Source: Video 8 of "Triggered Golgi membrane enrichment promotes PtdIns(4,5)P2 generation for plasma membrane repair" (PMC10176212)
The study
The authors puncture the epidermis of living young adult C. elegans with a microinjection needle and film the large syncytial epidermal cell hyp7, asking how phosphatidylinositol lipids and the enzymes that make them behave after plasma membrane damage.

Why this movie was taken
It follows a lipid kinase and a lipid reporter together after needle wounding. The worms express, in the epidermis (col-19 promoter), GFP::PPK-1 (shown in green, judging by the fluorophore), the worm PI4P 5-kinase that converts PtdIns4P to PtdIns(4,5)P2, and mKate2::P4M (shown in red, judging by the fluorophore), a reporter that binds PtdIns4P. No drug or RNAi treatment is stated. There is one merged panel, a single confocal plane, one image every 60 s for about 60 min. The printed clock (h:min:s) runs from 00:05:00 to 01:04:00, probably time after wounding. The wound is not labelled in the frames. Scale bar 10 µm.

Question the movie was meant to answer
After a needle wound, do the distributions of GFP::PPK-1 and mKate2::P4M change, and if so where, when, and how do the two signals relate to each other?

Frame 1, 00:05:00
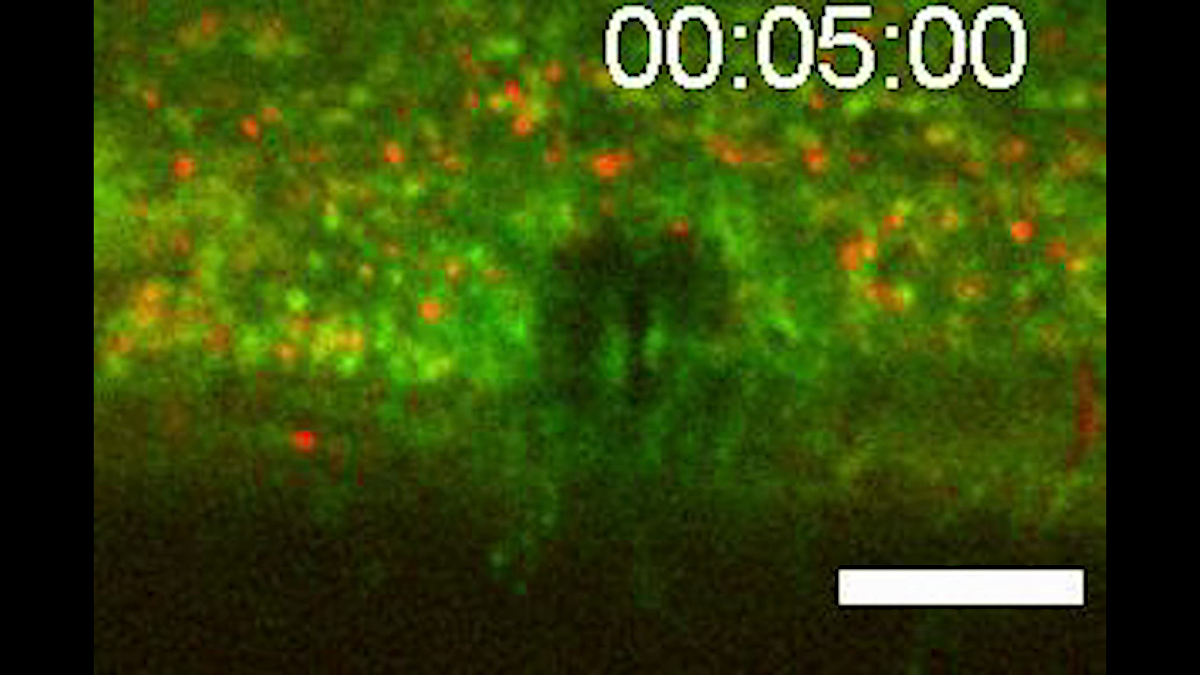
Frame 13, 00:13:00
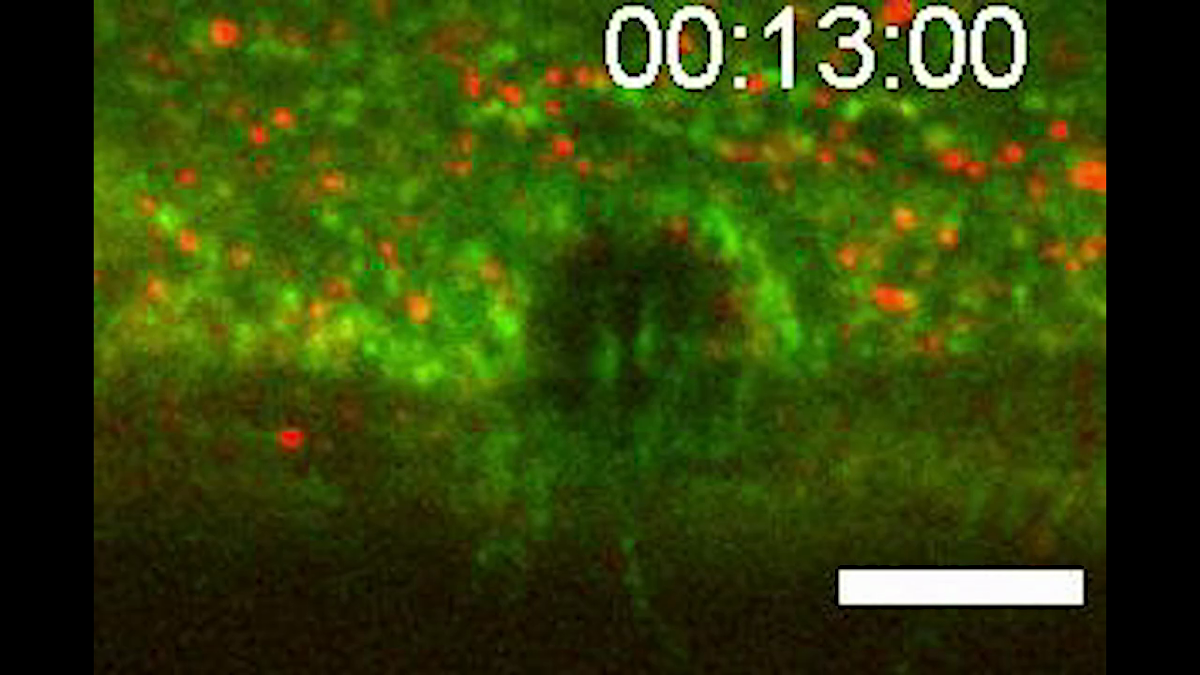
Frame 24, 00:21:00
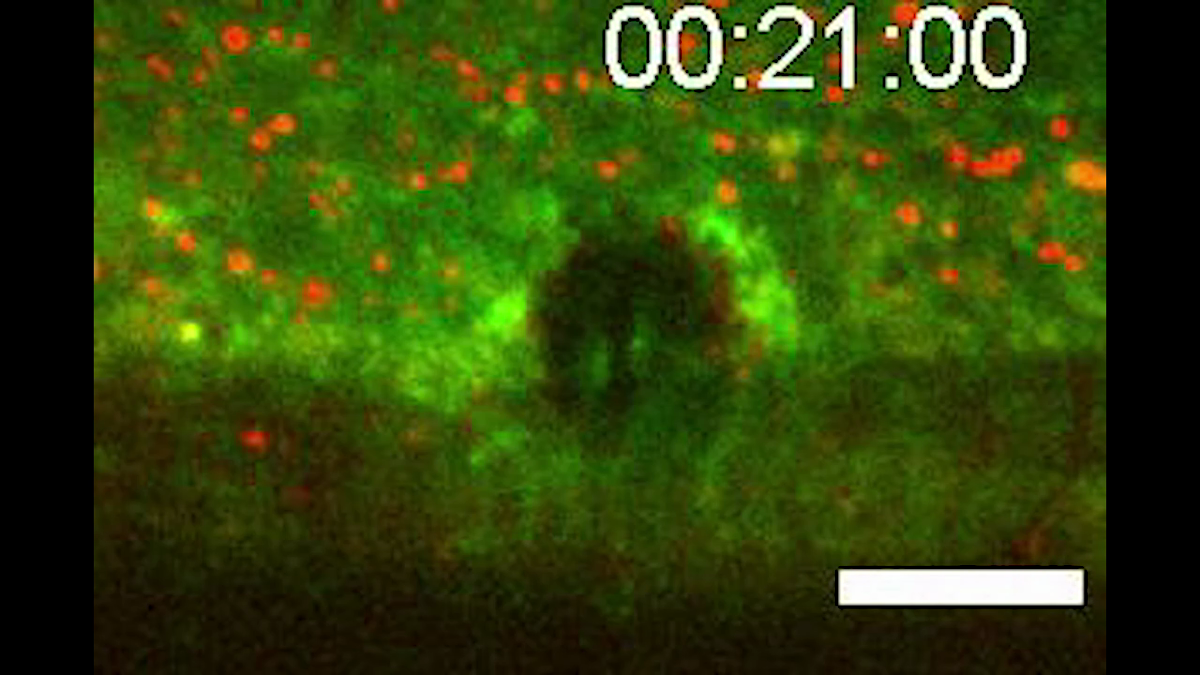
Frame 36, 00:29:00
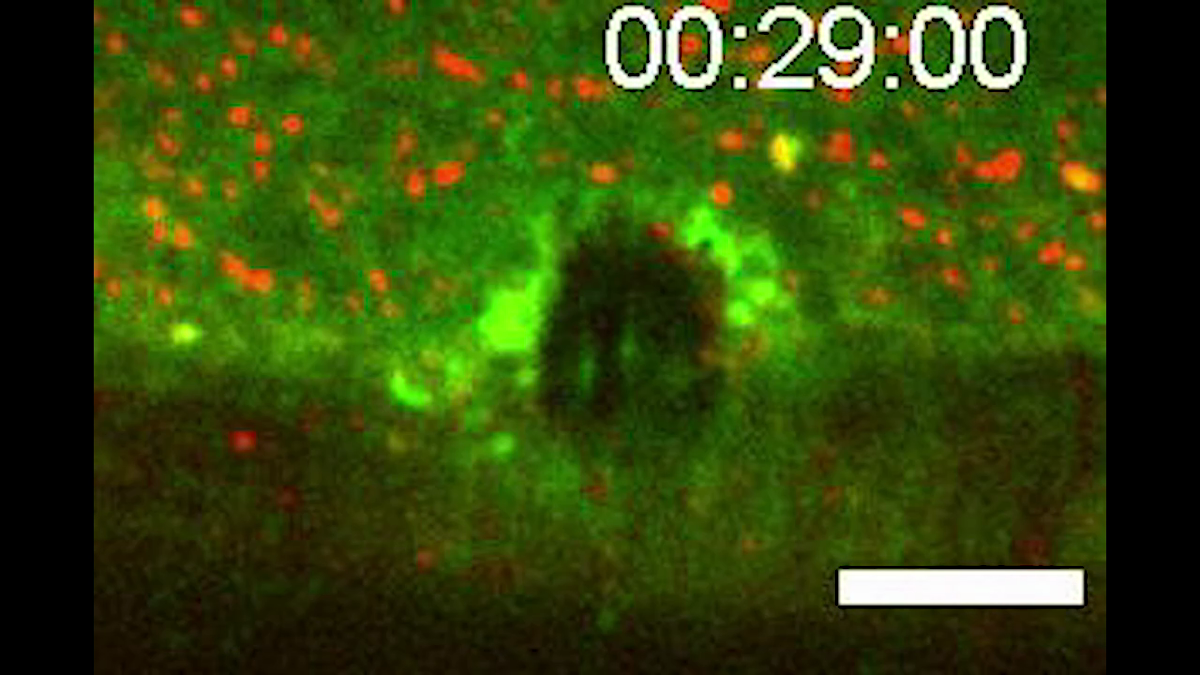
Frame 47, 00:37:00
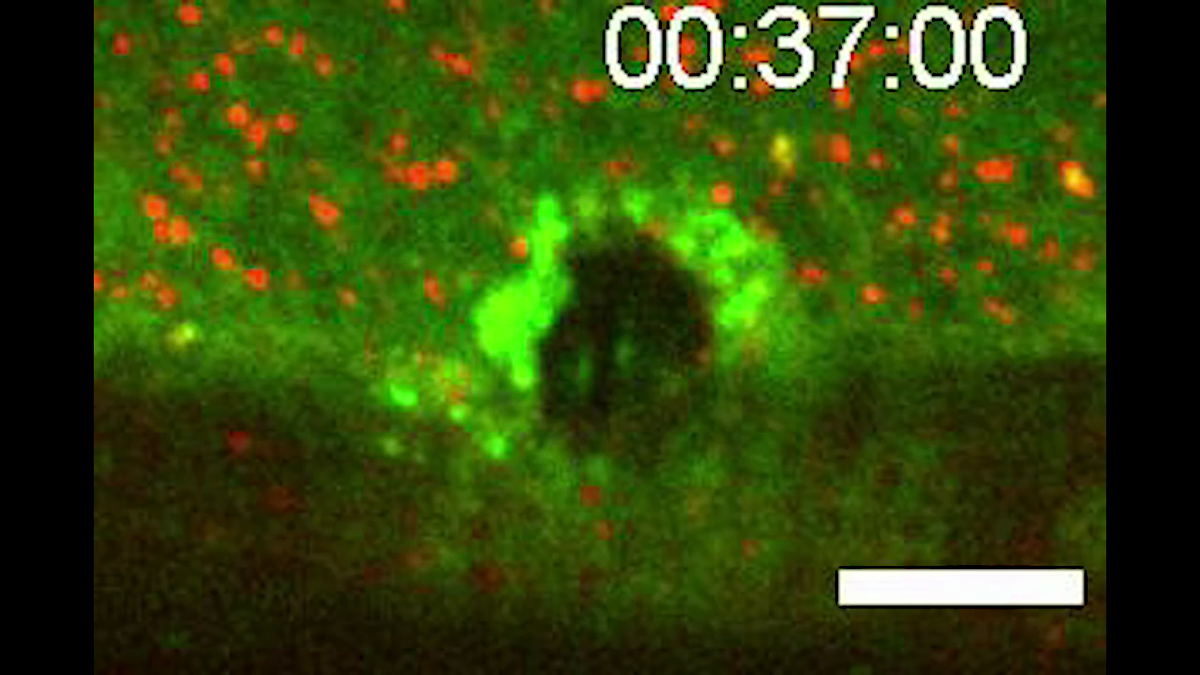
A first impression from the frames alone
A PtdIns4P-rich rim leads the kinase at the wound edge and PPK-1 later overtakes it. Seen: from about 9 min P4M forms a broken, partly beaded rim between the gap and the PPK-1 arc. It reaches up to about a micrometre closer to the gap than PPK-1 for more than 20 min. By about 37 min PPK-1 has moved inward and the two edges nearly coincide. Known: PtdIns4P is the substrate of PPK-1. Inference: the extreme edge may be a separate membrane zone, such as newly exposed or newly added PtdIns4P membrane, that the kinase invades only later. That order would suggest substrate membrane arrives first and enzyme second. An alternative is that PtdIns4P survives at the rim only because the kinase is not yet there. A channel offset is unlikely to be the whole cause, because the offset shrinks with time at the same place.

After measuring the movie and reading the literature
Early wound rim rich in PtdIns4P, kinase-poor
In one filmed worm wound, a marker for the lipid PtdIns4P reaches its normal level up to about 0.9 µm nearer the hole than the enzyme that uses this lipid, and the enzyme fills that rim later, but one equally fair measurement shows no separate edge.

The tests that would establish a substrate-first membrane zone cannot be run here: there is one PPK-1 movie, one wound and one plane, with no lipid-blind reporter and no general membrane marker beside PPK-1 at early times. One test that could be run came out against a separate zone. When each channel is scaled to its own local floor and plateau, the inner edges of P4M and PPK-1 coincide within noise.

What is seen is narrower. On the meshed flank a beaded P4M-rich rim lies inside the bright PPK-1 arc from about 9 to 37 min. Measured against ordinary epidermal brightness, P4M reaches half level nearer the hole by 0.87 µm at 15-19 min, 0.47 µm at 35-39 min and 0.19 µm at 45-49 min, and the difference vanishes at about 55 min. In the strongest bin 7 of 7 directions agree. Channels register within 0.03 µm.

My first report said that the other flank had no lead. That was wrong: failed fits had biased it. Cleaned, the left flank has a weaker lead, at most 0.51 µm in 5 of 8 directions, gone by about 30 min and then reversed. Leads on opposite sides at the same time cannot come from a sideways channel shift. In the first minutes, however, the order is unstable or reversed.

Together these results say that the early rim holds P4M at ordinary level while PPK-1 there is still low, and that PPK-1 later rises through the collar as the hole shrinks (inferred, about 60%). They do not show a distinct membrane that the kinase invades.

Other movies are mixed. In Video 6 P4M leads PH::GFP early, 0.68 µm with 12 of 19 directions for and 1 against, and this fades by 34 min; but peak-scaled profiles of that movie mostly lean the other way. Video 7 has no lead. In Video 3 a general membrane marker does not lead PH::GFP early and does so by only 0.22 µm at most, which weakens, but does not exclude, a generic-membrane explanation. The paper's Fig. S2I does show that marker filling a band inside PPK-1 at 3 h.

The paper already reports P4M at the wound before PtdIns(4,5)P2 and a need for PPK-1. It appears to print this recording as Fig. S2J, states near-complete colocalization, and draws kinase and lipid together in its model (Fig. 5N). The transient local shortage of kinase is not mentioned there, nor in the papers I found. It is a modest spatial detail of a known temporal order, worth a check on registered raw stacks from several wounds.

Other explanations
1. A separate PtdIns4P membrane zone that the kinase invades (about 15%). For: order on both flanks and an early P4M lead over PH::GFP in Video 6. Against: no separate edge with local scaling; order unstable before about 10 min; no lead in Video 7; PPK-1 front moves with closure.
2. General membrane rim that PPK-1 enters slowly, not specific to PtdIns4P (about 15%). For: in Fig. S2I at 3 h myr::mKate2 fills an inner band inside GFP::PPK-1; Fig. S1A shows early myr at the rim. Against: in Video 3 myr::mKate2 does not lead PH::GFP at 10-13.5 min (0.04, -0.12, -0.13 µm) and leads by at most 0.22 µm (25 of 36 directions, 19.5 min). No movie pairs myr with PPK-1 early.
3. Display or threshold effect (about 10%): brightening PPK-1 moves any fixed threshold inward. For: a check. Against: the colour difference is visible, and sector half-maximum, scaled to the peak, also shrinks before clipping. Channel offset is excluded.
4. PtdIns4P survives only where the kinase is absent: not testable, as PtdIns(4,5)P2 is not imaged here. Against: P4M later rises within the brightest PPK-1 collar (top-sector peak about 55 to 152 counts).

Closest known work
PMC10176212 (opened, source) is nearest: the same movie, and P4M at the wound before PtdIns(4,5)P2, with PPK-1 required. Left as new: only the local, transient shortage of PPK-1 in the P4M-bearing rim. PMC7043892 (opened by keyword): PH-PLCδ domains vanish and reorganise around C. elegans epidermal wounds; no P4M or kinase order in the passages read. PMC13762749 (opened by keyword): ESCRT-III ring and membrane remodelling at C. elegans wounds; no P4M/PPK-1 passage found. PMC11405805 (abstract only): PIP5K binds its own product with positive feedback; no wounds. PMC5696365 (abstract only): annexins near wound edges; no lipid kinase.

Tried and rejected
My earlier claim that the left flank has no lead: withdrawn after removing failed fits (a check against). My earlier claim that Video 6 has no lead rested on peak-scaled quadrant profiles (values -0.67 to +1.0 µm, mostly negative on three quadrants at 5-9 min); the fixed-scale test gives an early lead, so Video 6 also depends on the measure. Channel shift rejected. Red/green ratio kymographs dropped because green background in the gap falls from 83 to 48 counts. Clipping as sole cause rejected up to 37 min. Tests that cannot be run here: raw registered data, lipid-blind P4M, swapped fluorophores, PI4-kinase loss, early myr with PPK-1, z-stacks.

